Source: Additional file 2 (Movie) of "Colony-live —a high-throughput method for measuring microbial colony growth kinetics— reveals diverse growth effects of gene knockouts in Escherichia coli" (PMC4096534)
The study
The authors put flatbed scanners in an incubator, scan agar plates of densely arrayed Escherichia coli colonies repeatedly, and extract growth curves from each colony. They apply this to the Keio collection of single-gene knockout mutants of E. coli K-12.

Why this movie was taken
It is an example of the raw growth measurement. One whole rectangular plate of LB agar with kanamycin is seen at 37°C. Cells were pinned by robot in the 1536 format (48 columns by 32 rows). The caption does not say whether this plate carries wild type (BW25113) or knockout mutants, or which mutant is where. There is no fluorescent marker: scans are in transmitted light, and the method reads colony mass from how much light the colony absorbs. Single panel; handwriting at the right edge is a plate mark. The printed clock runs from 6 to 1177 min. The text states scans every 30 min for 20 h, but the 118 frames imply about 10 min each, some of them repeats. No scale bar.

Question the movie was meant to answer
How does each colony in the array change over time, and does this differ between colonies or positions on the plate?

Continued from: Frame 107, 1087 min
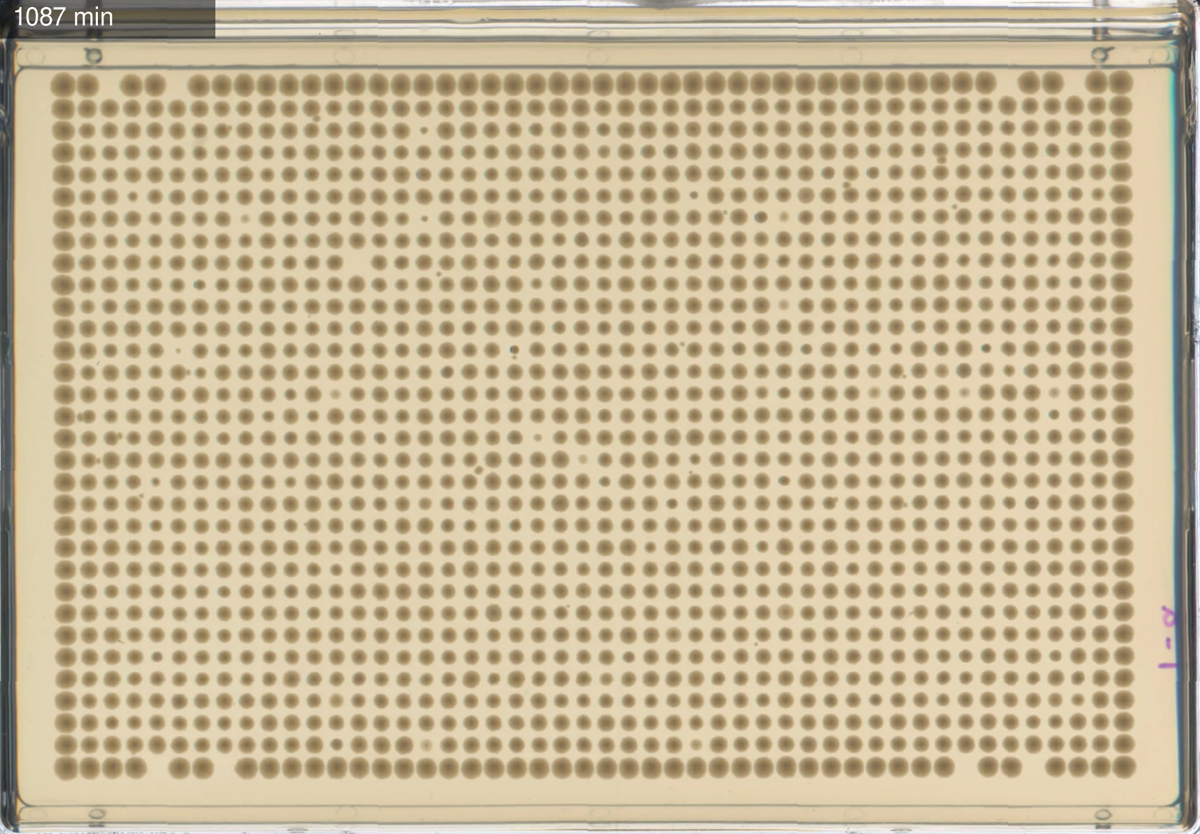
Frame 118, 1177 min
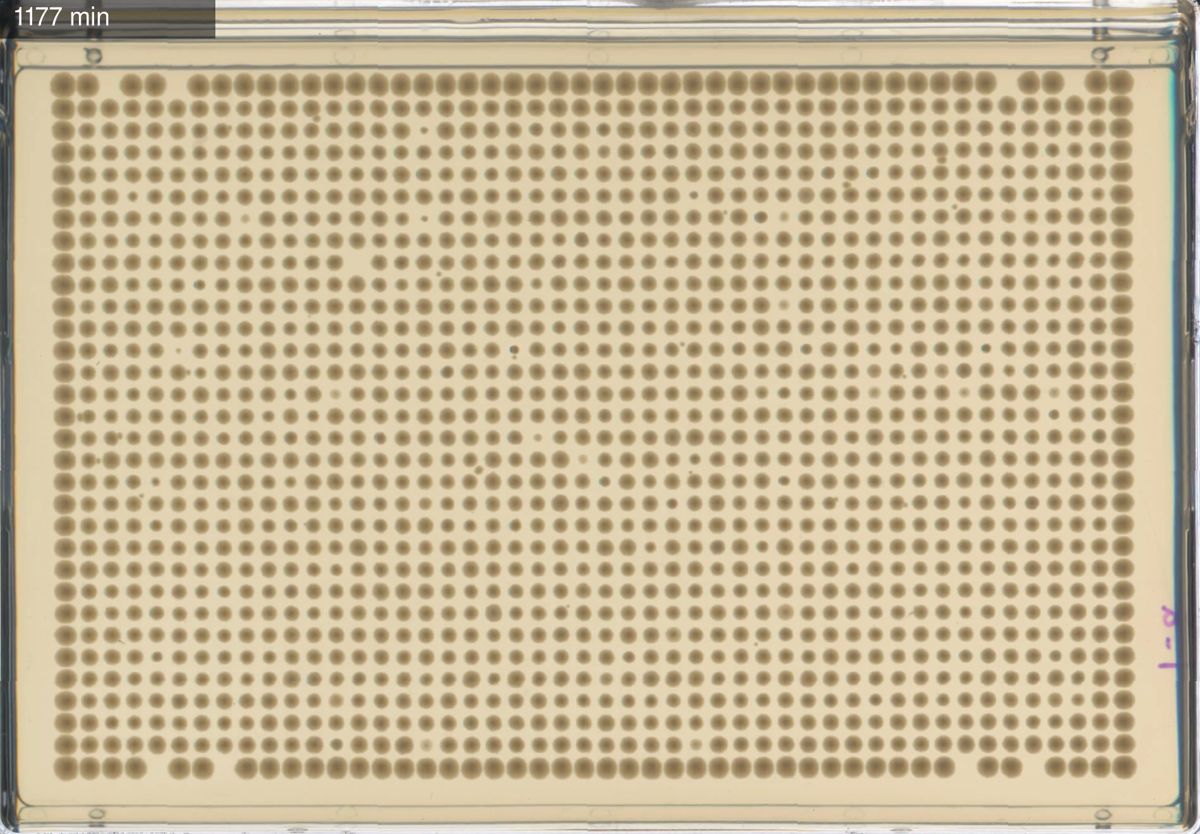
The interior of the array has reached a plateau, but its edge has not. From 1087 to 1177 min interior colonies change by less than about 1% in area and absorption, while almost every edge colony still widens slightly and gains about 5% in absorption. Interior and edge share the same plate, temperature and age, so the interior probably stopped because its local supply ran out, or because wastes built up, rather than because of a fixed time limit. Most interior cells are probably in or entering stationary phase, maintaining themselves rather than adding mass. Slow division balanced by death, or thickening of already dense colonies, could go unseen by absorption. No colony fades appreciably, so mass lysis is still not evident.

Interior colonies end near 1.6 mm across and edge colonies near 2.2 mm, with about twice the absorption. The second line ends about a quarter larger in area than the deep interior, and second-row colonies inward of a gap are larger still. Edge colonies finish visibly lopsided, reaching further toward the open agar.

Pale, most compact and off-grid colonies keep their sizes, and the gaps remain empty, so these differences outlast the growth period. Across the movie, populations diverged in emergence, spreading and final size, with position clearly shaping the last. Strain identities are unknown here, and inoculum could explain some interior differences. Separating genotype from inoculum and position would need replicate plates or position-corrected growth curves.

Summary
Each pinned dot is an *E. coli* K-12 population that feeds on the LB below it and shares that food with its neighbours by diffusion. At 6 min the array holds only faint inocula. By 186 min nearly every population is multiplying, despite kanamycin, so most strains are presumably resistant. Interior colonies then widen quickly, from about 0.64 mm at 186 min to 1.22 mm at 486 min, and ever more slowly afterwards. Their absorption keeps rising at a nearly steady rate until about 900 min, because rims and centres go on thickening. Growth then falls away and stops in the interior at about 1050 min, as expected if shared amino acids run out, although no nutrient was measured. The outer rows and columns are still growing slightly at 1177 min and end largest, about 2.2 mm against 1.6 mm. A few populations stay pale or compact, and one interior site plus eight paired gaps in the top and bottom rows never grow. No colony fades appreciably, so mass lysis is not evident.

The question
Partly answered. Almost all colonies follow one course: early darkening (6–186 min), spreading and thickening (186–636 min), mainly thickening (636–937 min), then a plateau in the interior from about 1050 min. Colonies clearly differ in final size, and position matters. All four outer lines start darker, probably from heavier inocula; this relative lead shrinks to 186 min, then grows steadily to about twice the interior absorption at 1177 min. A head start alone would not grow back in this way, so edge feeding is likely. Interior differences, such as pale or compact colonies, are clear, but their causes are not, because strain identities are unknown. The frames give apparent growth from absorption, but true lag and doubling times need calibrated curves.

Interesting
1. Unused agar seems to feed whoever borders it. Edge colonies reach further toward the open margin than inward, the second line ends about a quarter larger in area than the deep interior, and second-row colonies directly inward of a gap, no larger than others at 186 min, end about 20% larger in area than others in their row. In pinned fission yeast, leaving spots out of the middle of the plate also boosts the colonies around the space (PMC10604075). The pattern is clear; nutrient supply as its cause is likely, though waste removal could contribute. Test: pin one strain at equal dose, vary margin width and omit blocks of colonies.

2. Small colonies take at least two forms: pale and thin, or compact and dark-centred, and some compact ones later broaden. Spreading and thickening may be separable traits, affected by surface properties or cell adhesion. Confidence is low, since pin dents and inoculum could mimic this. Test: repin at matched density in random positions, then measure colony height and viable counts.

3. About a dozen off-grid colonies become visible one by one between about 276 and 636 min and stay small. They are probably stray cells from pinning, late because each began from few cells and then starved by established neighbours; contaminants are possible. Confidence is moderate. Test: sequence the knockout junction, and restreak on fresh agar to see whether they grow to normal size.

